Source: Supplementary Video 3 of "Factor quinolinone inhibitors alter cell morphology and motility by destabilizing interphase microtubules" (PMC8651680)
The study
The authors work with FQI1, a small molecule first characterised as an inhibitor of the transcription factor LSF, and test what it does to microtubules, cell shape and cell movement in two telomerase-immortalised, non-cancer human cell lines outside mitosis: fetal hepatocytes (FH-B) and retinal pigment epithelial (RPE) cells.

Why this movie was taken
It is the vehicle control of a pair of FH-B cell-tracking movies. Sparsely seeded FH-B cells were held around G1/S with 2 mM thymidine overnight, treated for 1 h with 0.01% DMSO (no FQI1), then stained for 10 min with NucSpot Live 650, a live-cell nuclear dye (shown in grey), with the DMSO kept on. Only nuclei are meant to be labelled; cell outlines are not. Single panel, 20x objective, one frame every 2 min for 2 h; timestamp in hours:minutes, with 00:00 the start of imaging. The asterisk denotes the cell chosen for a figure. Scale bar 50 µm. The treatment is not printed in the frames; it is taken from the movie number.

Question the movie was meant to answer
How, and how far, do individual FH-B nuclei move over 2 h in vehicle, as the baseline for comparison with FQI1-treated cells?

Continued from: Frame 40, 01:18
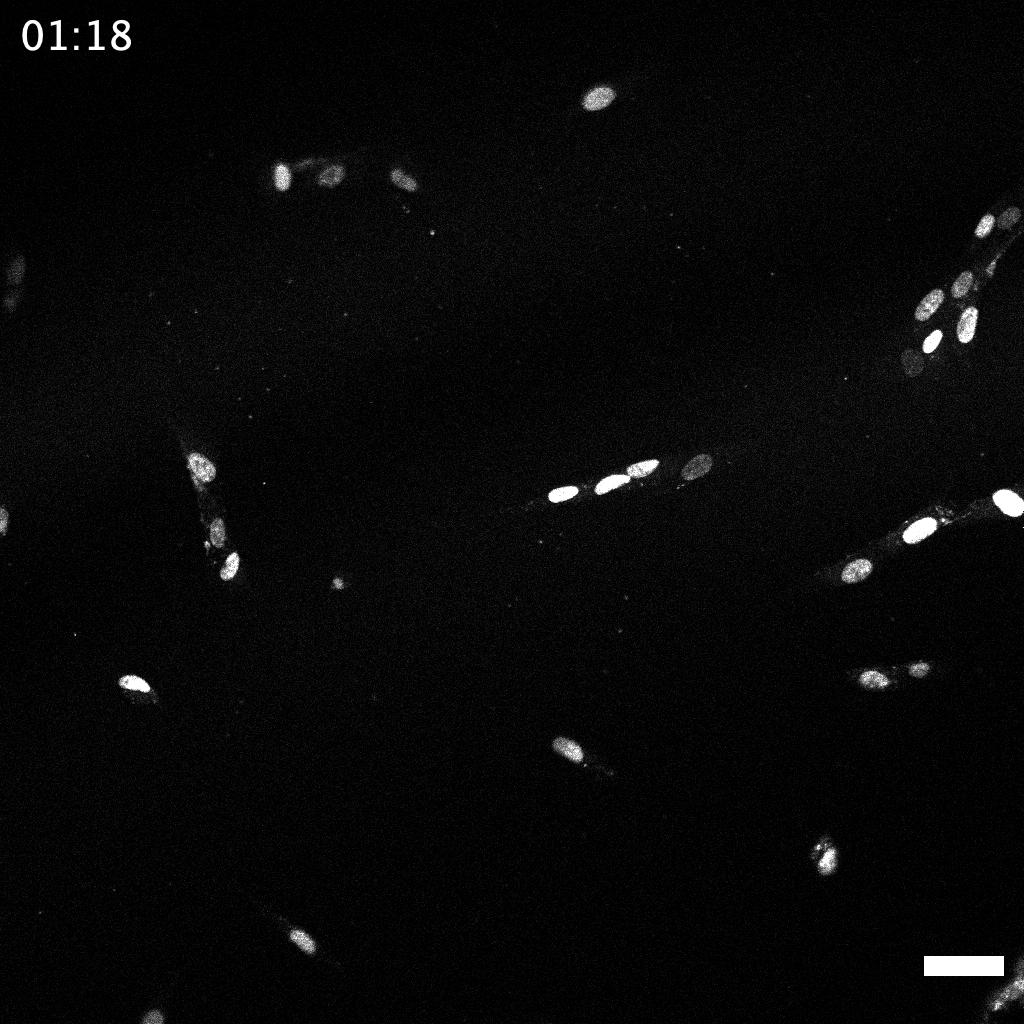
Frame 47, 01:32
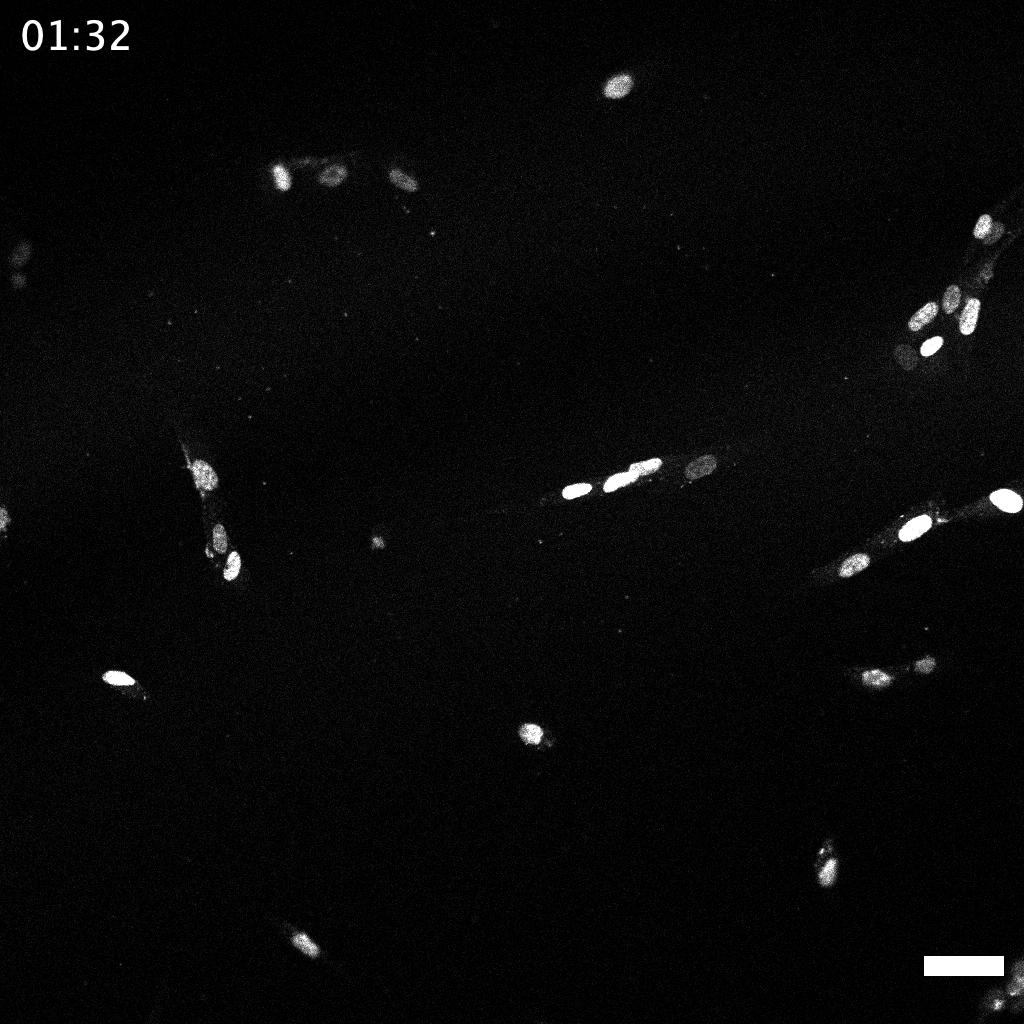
FH-B cells still migrate one by one, and the two isolated cells show it best. The lower-centre cell speeds up to about 1.8 µm/min, covering some 25 µm; its stained tail shortens, and over the last few minutes its nucleus goes from oval to compact and brighter. This probably reflects loss of stretch along the cell as the rear lets go. Early mitotic rounding would look similar, but it is less likely under thymidine and no condensed chromosomes are visible. The cell near the top moves about 14 µm, roughly 1 µm/min.

In the central row the leader stays nearly stopped while the cells behind close in by about 5 and 9 µm, so the elongated nucleus now overlaps the leader's: bunching continues, without recoil. The right-hand group has almost settled, with 1–4 µm moves. In the upper-right cluster, two nuclei travel 12–14 µm down the group while another goes about 5 µm the other way, so two-way traffic persists there.

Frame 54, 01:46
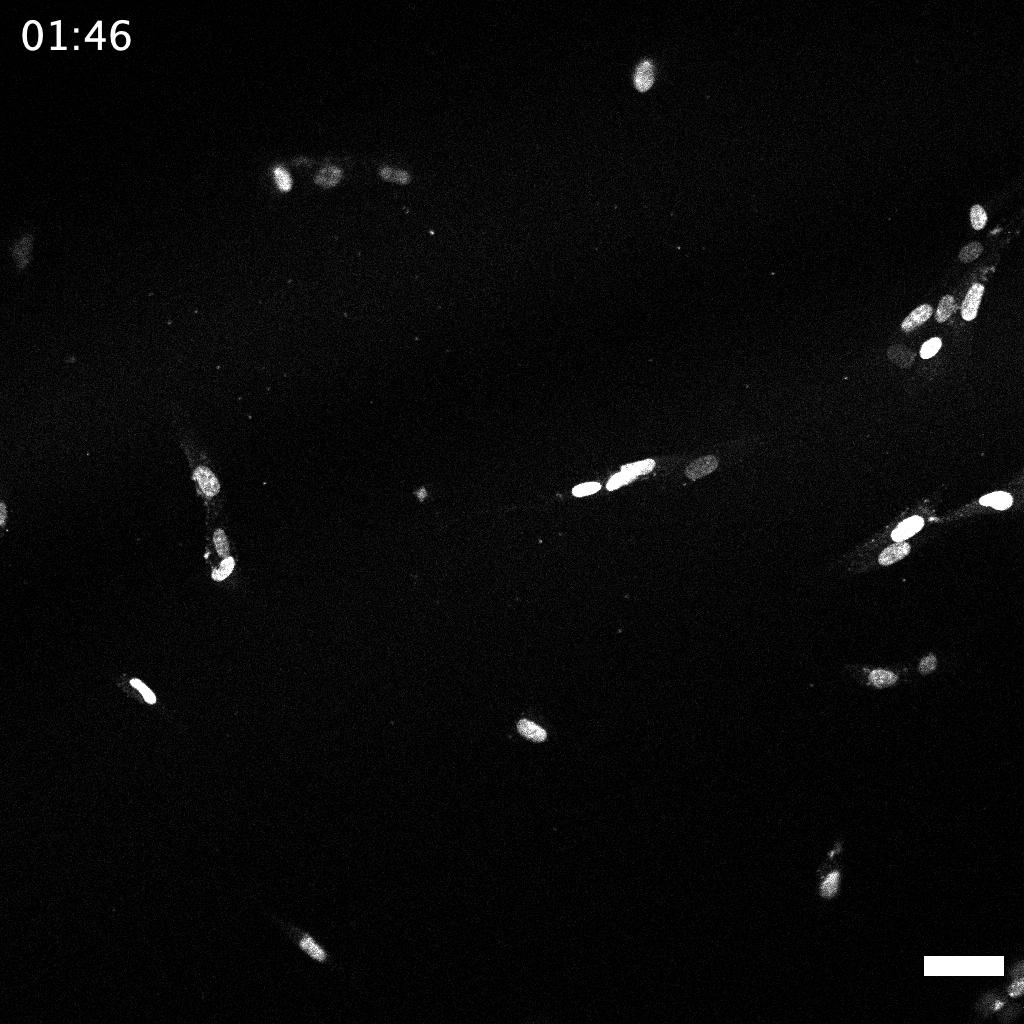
FH-B cells move in bursts, and a nucleus can jump well ahead of its usual pace. In the right-hand group, the dimmer end cell, nearly settled before, sends its nucleus about 14 µm toward its bright neighbour in 4 min (roughly 3.5 µm/min, the fastest so far). The nucleus compacts briefly, then slows as it comes alongside, after about 26 µm in total. Stained cytoplasm remains behind it, so part of this jump may be nuclear translocation inside a stretched cell.

The lower-centre nucleus is oval again and nearly stationary, which argues against early mitosis and favours a temporary shape change. The lone lower-left cell turns back: from about 01:34 its nucleus moves about 17 µm, mostly late, toward its former stained tail, and stained cytoplasm gathers on the opposite side. The nucleus narrows and bends, suggesting a polarity reversal with squeezing.

In the upper-right cluster, a dim nucleus slides about 18 µm down from under or over a brighter one that moves up. The central row stays bunched, only its rear cell gaining about 6 µm.

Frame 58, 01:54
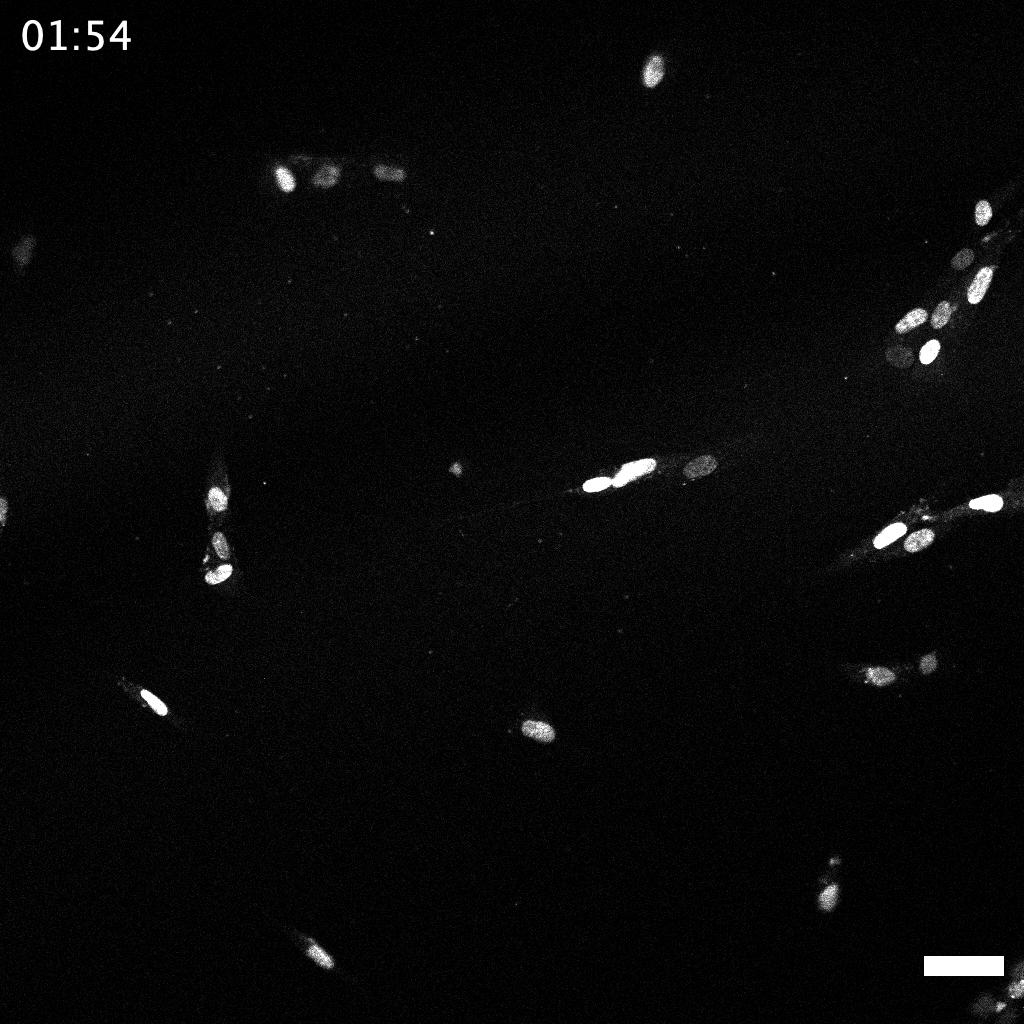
FH-B cells again pass one another and move in sudden steps. In the right-hand group, the dimmer nucleus travels about 18 µm past its bright neighbour, slowing from roughly 3 to 1.5 µm/min, while the bright one moves about 12 µm the other way and speeds up. Head-on contact again ends in passage, not recoil.

In the left-hand row, the upper nucleus barely moves for 4 min, shifts about 3 µm, then jumps about 9 µm toward its lower neighbours in a single 2 min step (about 4.5 µm/min, the fastest so far) and becomes more compact. Its stained tail swings into line at the same time. This is probably sudden detachment of a stretched rear, letting tension pull the nucleus forward, so peak nuclear speed may overstate steady crawling.

The lone lower-left cell advances about 10 µm on its reversed course as its bent nucleus straightens, now with cytoplasm trailing behind, supporting the reversal. In the central row, the rear cell gains about 8 µm and reaches the overlapping pair. No mitosis is visible.

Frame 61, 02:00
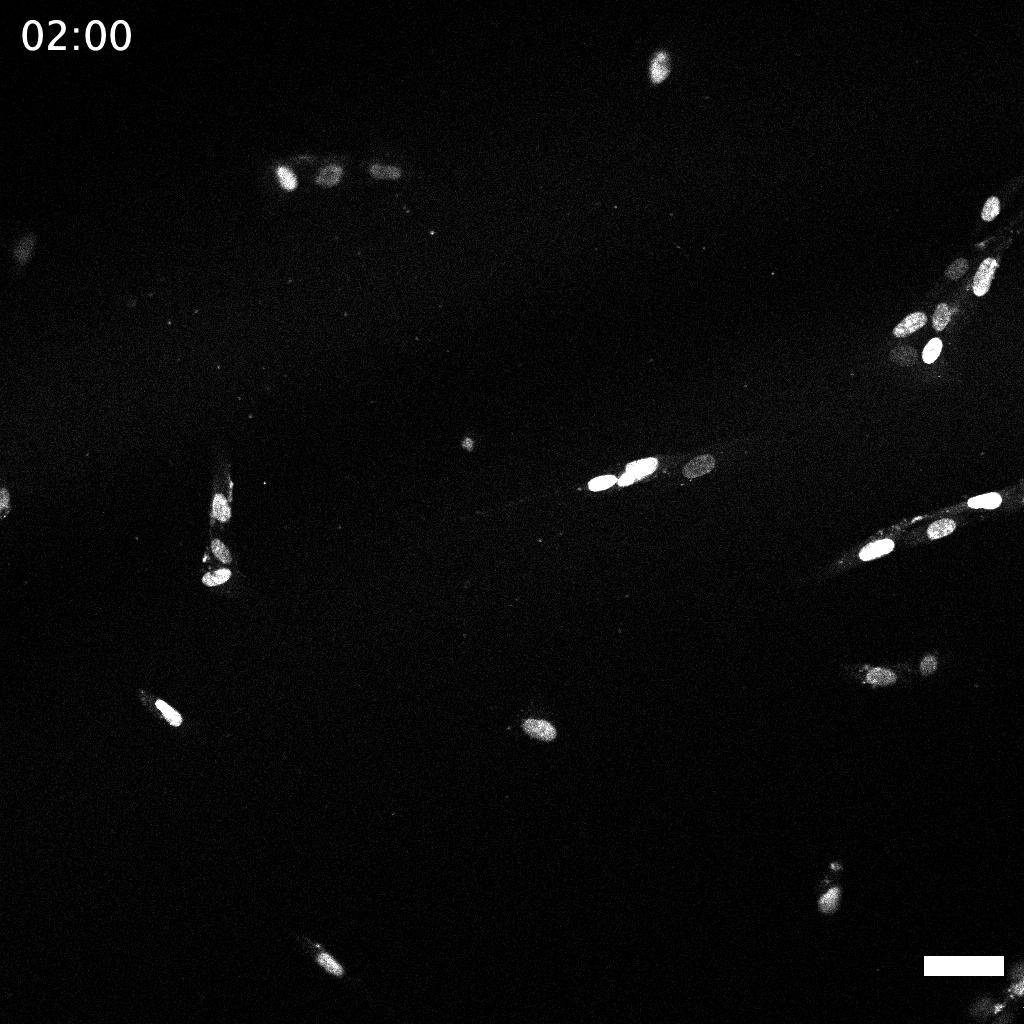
FH-B cells finish as they began, motile, intermittent and individually directed. In the right-hand group, the two passing nuclei move about 12 and 15 µm in opposite directions, and their centres part from roughly 19 to 42 µm. The dimmer nucleus takes its fastest step first, then the bright one, each at about 3.5 µm/min, so they do not spring apart together. Stained cytoplasm behind the bright nucleus straightens into a strand, probably its rear under tension.

The lone lower-left cell advances about 11 µm on its reversed course while its tail tip draws in about 15 µm, further supporting the reversal. In the upper-right cluster two-way traffic continues at 5–8 µm per nucleus. The lower-centre nucleus and the overlapping central pair barely move.

The vehicle baseline is therefore broad: nearly paused cells at about 0.2 µm/min alongside travelling cells that average 0.7–1 µm/min over the two hours, with runs of 1–2 µm/min and brief faster nuclear steps. No mitosis was visible, so division does not explain these movements.

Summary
FH-B cells migrate by extending an actin-driven front, gripping the substrate and pulling the rear in with myosin, while cytoskeletal links carry the nucleus along. This is known from migrating cells generally; here only nuclei and some stained cytoplasm are visible. Motion was individual and intermittent throughout. Isolated cells ran, paused and reversed. The lower-centre cell moved one way until about 00:44, then went back along nearly the same line until about 01:38. The lone lower-left cell turned back at about 01:34. In the rows, cells shared an axis but not always a direction. Nuclei passed one another in the central row (00:30–00:50), in the left-hand row (00:42–01:00), in the right-hand group (00:28–01:08, again 01:46–02:00) and in the upper-right cluster. The central row's leader then stalled and followers bunched behind it. Tails often shortened while nuclei lagged or jumped, as expected if the rear releases in steps. Nuclei stayed intact and no mitosis was visible.

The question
Vehicle nuclei move substantially but very unequally. Twenty nuclei that could be followed for at least 90 min averaged 0.2–1.05 µm/min along their paths (median about 0.4), with net travel of 10–99 µm (median about 29). Between 00:00 and 02:00, the asterisked nucleus travels about 100 µm net (0.8 µm/min) and the top cell about 85 µm, both nearly straight. The dim nucleus ahead in the central row gains only about 10 µm. Reversals hide travel: the lower-left cell covers about 125 µm for about 40 µm net, and the lower-centre cell about 105 µm for about 20 µm, so net displacement alone would understate motility. The baseline is answered clearly for isolated cells and partly for crowded ones, where overlaps make identities uncertain. This movie alone says nothing about FQI1's effect.

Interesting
1. Cells meeting head-on in the right-hand group pass without recoil, twice. This is unlike neural crest cells colliding on narrow tracks, where about 73% reverse, 25% stick and under 2% walk past [PMC5161303]. It could mean weak contact inhibition of locomotion, or contact restricted to narrow processes: in the study's membrane-stained vehicle movie, FH-B cells are long and some end in thin strands. Passage is fairly certain; the mechanism is not. Test with membrane and actin labels in confocal stacks, scoring collisions on open substrate and on narrow lines.

2. Two isolated cells reverse, with stained cytoplasm afterwards trailing on the new rear side, and a third, near the bottom edge, shuttles back and forth by 15–25 µm. This may be front–rear switching in elongated cells. I am confident of the reversals, not of their cause. Test by imaging a Rac or RhoA sensor with a centrosome marker, and ask whether perturbing microtubules changes reversal frequency.

3. A small stained body comes into focus beside the lower-left cell at about 00:10, moves at about 1.3 µm/min until 00:40, then travels about 205 µm almost straight by 02:00, averaging 2.6 µm/min, while substrate specks stay put. A faint skirt around it changes side from frame to frame. It could be a motile anucleate fragment, as known from fish keratocytes [PMC5206284], or a small cell or drifting debris. Confidence is low, and its origin is unknown. Test with phase contrast, DNA and membrane labels, and actin inhibition.

